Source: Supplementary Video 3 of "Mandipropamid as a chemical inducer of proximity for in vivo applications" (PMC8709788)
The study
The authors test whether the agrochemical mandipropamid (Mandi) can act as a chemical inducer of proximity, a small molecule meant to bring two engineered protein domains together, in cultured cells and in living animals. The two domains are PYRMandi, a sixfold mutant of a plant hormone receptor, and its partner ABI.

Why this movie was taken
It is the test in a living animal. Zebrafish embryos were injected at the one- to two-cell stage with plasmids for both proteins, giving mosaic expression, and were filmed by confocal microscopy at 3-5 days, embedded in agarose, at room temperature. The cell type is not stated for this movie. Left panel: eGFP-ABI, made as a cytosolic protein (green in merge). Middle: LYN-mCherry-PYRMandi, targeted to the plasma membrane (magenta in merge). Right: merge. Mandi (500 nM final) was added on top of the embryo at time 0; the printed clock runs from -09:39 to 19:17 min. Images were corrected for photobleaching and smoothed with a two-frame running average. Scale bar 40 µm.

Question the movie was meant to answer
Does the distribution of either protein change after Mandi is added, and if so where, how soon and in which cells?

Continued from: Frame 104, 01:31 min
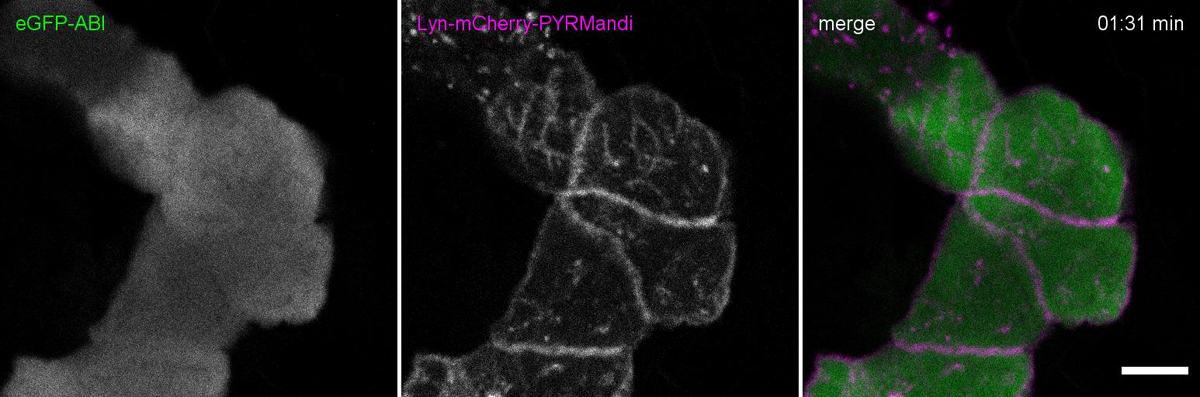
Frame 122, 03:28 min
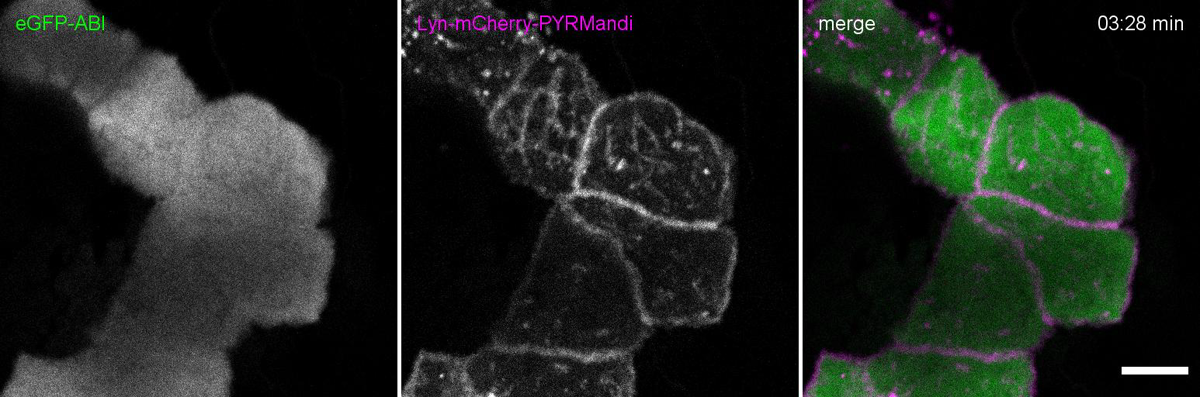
The switch still shows no sign of closing nearly three and a half minutes after Mandi. eGFP-ABI fills the cytoplasm and forms no rim even along the sharp, PYRMandi-rich border between the two upper cells. Drug delivery may still be limiting, or too little ABI may be bound to show against the cytosolic pool.

The tissue probably drifts slowly in depth again: both proteins dim in the lower-left cell, whose puncta fade, while the border between the uppermost cell and the one beyond reappears and ABI rises in that farther cell.

In the right-hand upper cell, the body at the end of the long line loosens into a small cluster by about 02:29, then becomes a brighter, elongated body. New PYRMandi-positive puncta also appear near the outer edge and persist. The lines remain visible throughout, so clustering or moving endosomes may contribute beyond the drift. ABI gathers on none of them, and similar rearrangements preceded Mandi.

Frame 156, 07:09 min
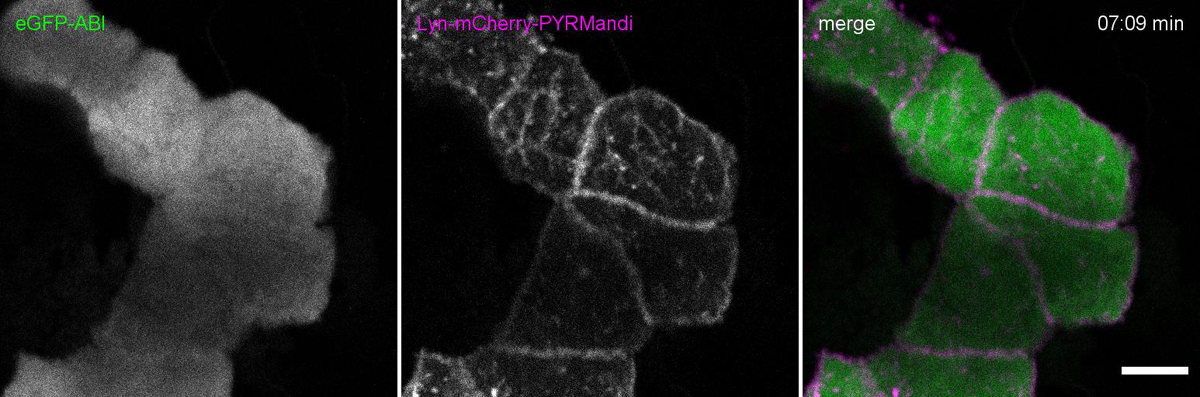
The switch probably begins to close near the end of this interval, six to seven minutes after Mandi. Nearly all eGFP-ABI is still diffuse. Along the border between the right-hand upper cell and its lower neighbours, however, ABI rises above the cytoplasm on either side, by about 4% at 06:30 and 7% at 07:09, after staying near zero until about 04:00. Weaker gains appear by 07:09 at the junction between the two upper cells and on the lowest horizontal border. PYRMandi on these borders dims slightly meanwhile, so mCherry leakage or sharper focus would not readily explain the gain. Because cytosolic ABI could cross a cell within seconds to reach bound receptor, the delay points more to slow drug delivery than to slow protein movement.

In the right-hand upper cell, the elongated PYRMandi-positive body breaks up between about 04:07 and 04:39, and scattered puncta then accumulate across the cell while the lines partly persist. Dispersing endosomes or a slight depth shift could explain this. Small dark spots also appear in the ABI signal of the upper cells, so some organelles still exclude ABI rather than collect it.

The cell beyond the uppermost one gains ABI throughout its cytoplasm, especially late on, and its shared border sharpens, repeating the earlier depth shifts.

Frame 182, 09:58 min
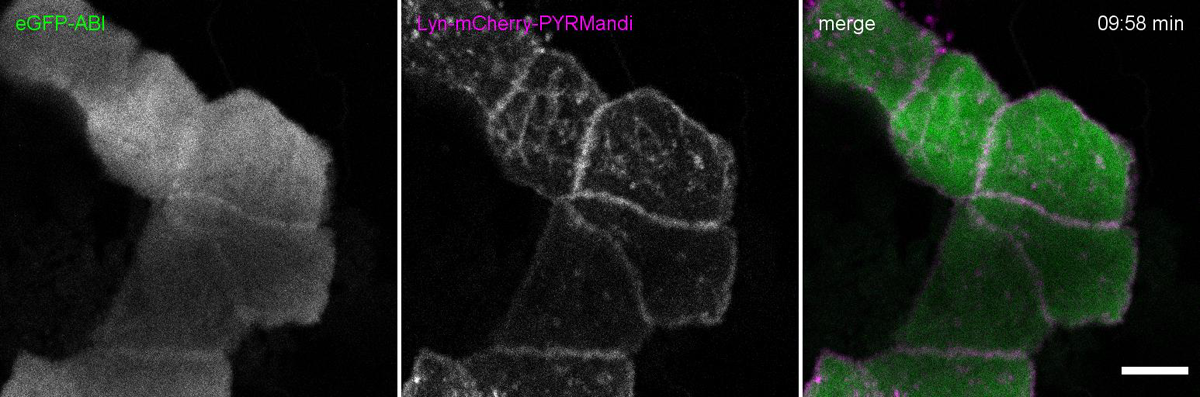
The switch keeps closing and its effect is now plain: Mandi has probably reached the cytosol and turned anchored PYRMandi into a docking site for ABI. Along the border between the right-hand upper cell and its lower neighbours, eGFP-ABI climbs from about 7% above the neighbouring cytoplasm to about 25%, becoming a visible line at about 07:40-08:30. The lowest horizontal border reaches a similar level, with fainter lines at the junction between the two upper cells and on the slanting border. PYRMandi on most of these borders dims until about 09:50, so this looks like true recruitment; only the last few seconds bring a small rise in PYRMandi with another depth shift. Signal leaking from mCherry is unlikely, since stronger PYRMandi borders showed no ABI line before Mandi.

In related plant receptors, ligand closes a gate loop over the pocket, creating the surface that grips the phosphatase (PMC4333806). Onset on several borders at nearly the same time suggests that drug delivery set the delay. Most ABI remains cytosolic, so capture is partial, and shows best where two expressing cells' membranes adjoin.

In the right-hand upper cell, PYRMandi puncta give way to smaller, clustered spots, but similar rearrangements preceded Mandi, and ABI enrichment on them is not clear.

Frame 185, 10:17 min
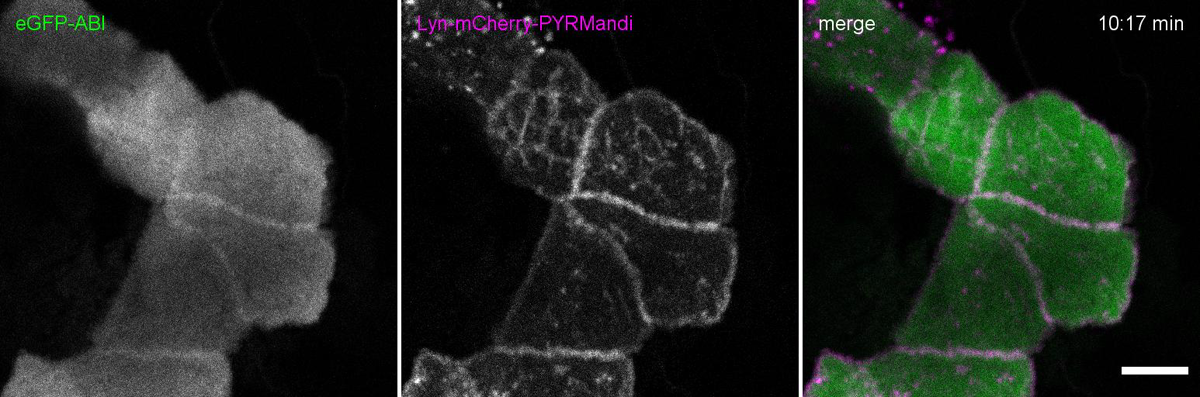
The switch keeps closing, but most of what changes in these 19 seconds is probably another depth shift. Both proteins brighten together in the two lower cells, by around 40%, and PYRMandi rises along the slanting and lowest borders. ABI's share at these borders, relative to the cytoplasm beside them, climbs only a few percent. The line of eGFP-ABI on the slanting border, faint before, therefore comes into clear view: a vague patch at its upper end resolves into a curved line by 10:11, and by 10:17 a line follows much of the border downward. Before Mandi, this border sharpened repeatedly without an ABI line, so the enrichment itself is real even if its sudden clarity is not. Edges facing unlabelled neighbours show no clear rim, probably because a single membrane offers fewer docking sites.

PYRMandi also sharpens in the uppermost cell's network, while the cell beyond dims in ABI and their shared border fades. Faint ABI streaks begin to follow the network, which earlier views at this depth did not show, but they are still too weak against the bright cytosol to be sure. Most PYRMandi puncta gain no clear ABI.

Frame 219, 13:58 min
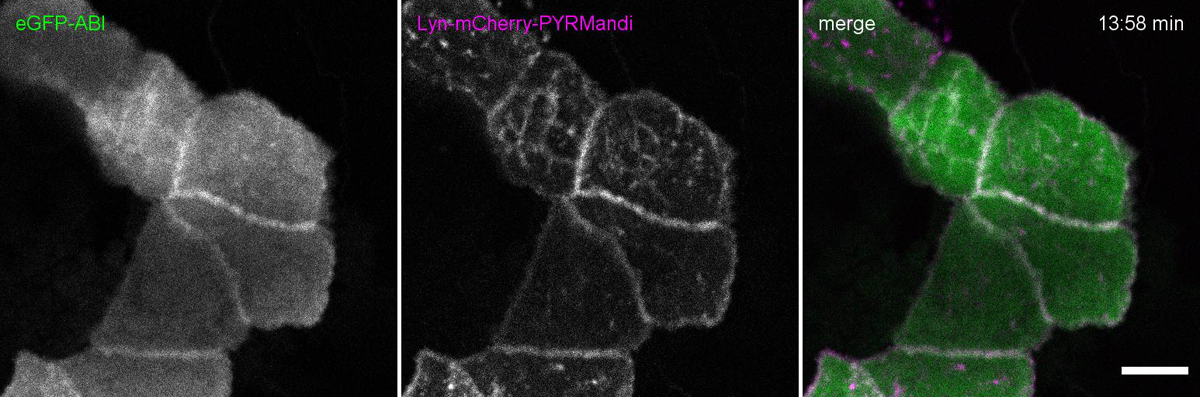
The switch keeps closing, steadily rather than in a burst. Over nearly four minutes, eGFP-ABI builds up along every border shared by expressing cells, turning the faint lines into strong, continuous ones. PYRMandi on these borders holds its place without a matching gain, so each stretch of membrane is capturing more ABI. Cytosolic ABI could reach a border within seconds, so the slow climb probably follows Mandi still accumulating inside the cells.

ABI capture now extends beyond the shared borders. A thin ABI rim emerges on parts of the right-hand upper cell's free edge, fitting a single membrane with fewer docking sites. In the uppermost cell, ABI lines increasingly follow the PYRMandi network, and small ABI spots appear in its neighbour, so folds or contacts, and perhaps internal compartments, probably recruit it too.

The lower cells' cytoplasm looks darker, as depletion would predict, but their PYRMandi puncta also fade, so depth drift may contribute. Considerable ABI remains cytosolic.

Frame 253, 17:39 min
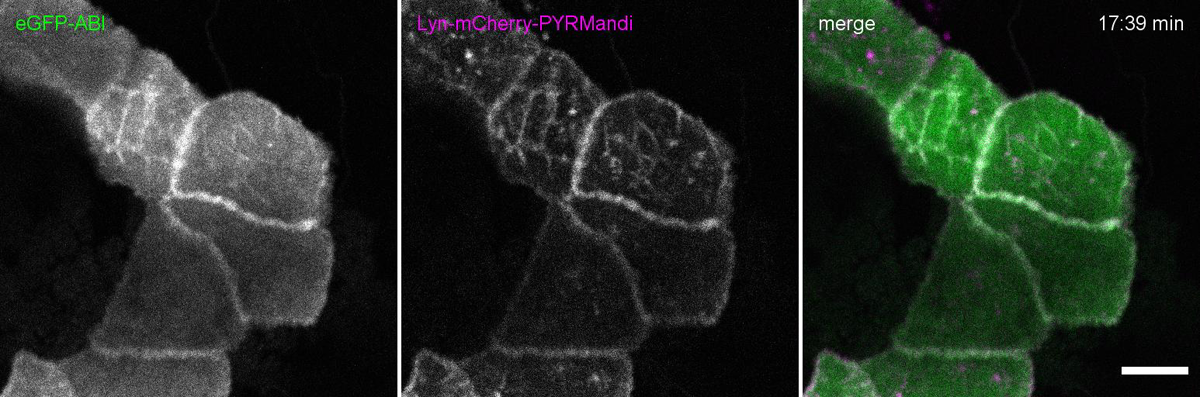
The switch keeps closing, and ABI capture strengthens on every membrane that has shown it. In the uppermost cell, the blurred ABI streaks already present sharpen by about 15:00 into lines matching the PYRMandi network, then strengthen while the cytoplasm between them stays nearly level. Fainter ABI lines in the right-hand upper cell strengthen alongside. Before Mandi, such lines sharpened without gaining ABI, so depth drift may clarify them but cannot explain the enrichment. The folds or contacts therefore probably carry accessible PYRMandi on their cytosolic face.

The shared borders also keep gaining ABI. Where the right-hand upper cell meets its lower neighbours, the membrane signal passes about twice that of the cytoplasm beside it. The lowest horizontal border gains ABI as its PYRMandi signal weakens, again arguing against leakage from mCherry. Rims of ABI become clearer on free edges of the right-hand upper cell and of both lower cells.

Many PYRMandi-positive puncta, especially in the cell beyond the uppermost one, gain no matching ABI. That weakens my earlier idea that puncta generally become recruitment sites. Some may be late endosomes or lysosomes, where the receptor is enclosed or degraded while acid-tolerant mCherry survives (PMC3931630). Considerable ABI remains cytosolic.

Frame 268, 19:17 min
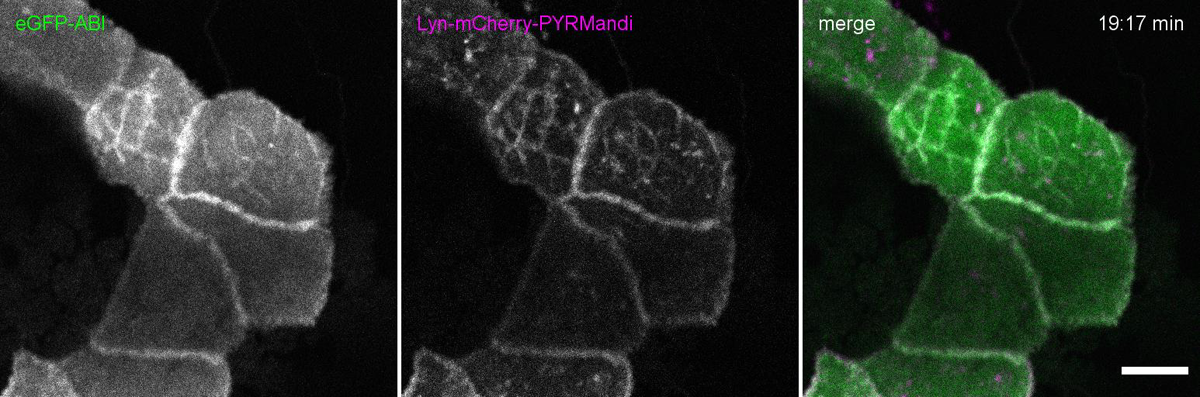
The switch stays closed, and capture is still rising in places. Over these 98 seconds ABI hardly changes at the junction between the two upper cells and on the slanting border, but it still climbs where the right-hand upper cell meets its lower neighbours and on the lowest horizontal border. It also strengthens on the network and on free edges. So the system as a whole has not clearly reached a plateau. Mandi or available PYRMandi sites may be nearing saturation at some membranes, though the interval is too short to be sure, and considerable ABI remains cytosolic.

In the right-hand upper cell, ABI lines already faintly present sharpen, including a small closed loop and a line beside the left junction. PYRMandi marks the loop too, and its lines rearrange somewhat, so slight depth drift probably helps reveal them. A compact ABI spot there, visible since soon after 10 minutes, persists with a PYRMandi partner, so a few puncta probably do recruit ABI, although most still do not.

Overall, ABI moved to membranes already bearing PYRMandi, beginning faintly 6-7 minutes after Mandi and plainly by 10, in several co-expressing cells. Without a vehicle control or washout here, the timing supports drug causation but reversibility remains untested.

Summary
The system is a two-part chemical switch in a mosaic patch of flat zebrafish cells, probably skin. A Lyn anchor holds PYRMandi on membranes, eGFP-ABI is free in the cytosol, and Mandi should make the receptor grip ABI. From -09:39 until the drug at 0 min, ABI stayed diffuse while PYRMandi marked borders, a fine network and puncta. Tissue movement and depth shifts, one of them just as the drug was added, brightened, dimmed or rearranged both signals, but never produced an ABI rim. The switch still looked open at 03:28. On the strongest shared border ABI first exceeded the neighbouring cytoplasm by about 4% at 06:30 and 7% at 07:09. It reached about 25% by 09:58, about 60% by 14 min and roughly 105-110% at the end. Capture on the network began faintly at about 10 min, was evident by 14 min and sharp from about 15 min. At 19 min ABI was level on some borders but still rising on others, with considerable ABI still cytosolic. ABI could cross a cell within seconds, so slow Mandi entry probably set the delay and gradual climb.

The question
Yes for ABI: it moved from diffuse cytosol to membranes bearing PYRMandi, starting faintly 6-7 minutes after Mandi and plainly visible by 8-10. Capture was strongest on borders between co-expressing cells and on the upper cells' network, and weaker on free edges. PYRMandi showed no consistent relocation; its changes resembled those before the drug. Comparing -09:39, -07:22, 00:19 and 03:28 with 09:58 and 19:17 shows this clearly. Sharp PYRMandi borders without ABI lines before onset, and ABI gains while border PYRMandi dimmed, argue against leakage and focus as explanations. Causation by Mandi is answered only partly, because this one animal has no vehicle control. Reversibility of the Mandi response and the cell type remain untested here.

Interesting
1. ABI capture began late and climbed over minutes. In the paper's companion movies of cultured COS-7 cells, ABI appears on receptor-bearing mitochondria within about 10-20 seconds of 100 nM Mandi, and its gain there is mostly complete within about a minute even at 10 nM. The switch itself can therefore close far faster than it did here at 500 nM. Drug penetration through agarose and tissue is the likely limit, though the cell type, anchor and imaging also differ. Injecting Mandi beside the cells or varying the dose in fish would test this.

2. The PYRMandi network lies near one face of the cells and later captures ABI, so it probably has accessible receptor on its cytosolic side. I am fairly confident it is a lasting membrane structure, but unsure which. Its lines lie roughly 10 µm apart, sparser than I would expect of the maze-like microridges on zebrafish surface cells (PMC4309568). Surface folds, an imprint of cells beneath, or the membrane channels that basal skin cells form around sensory axons (PMC6778804) remain possible. Z-stacks with actin, axon and basal-cell markers, or electron microscopy, could decide.

3. Most PYRMandi puncta gain no matching ABI, although a few seem to. Some may be lysosomes where receptor is enclosed or degraded while mCherry, which resists acid (PMC3931630), survives; others may lie too deep or carry too little receptor. I am only moderately confident. Rab5, Rab7 and Lamp1 markers, lysosome inhibitors and a second tag on PYRMandi could test this.

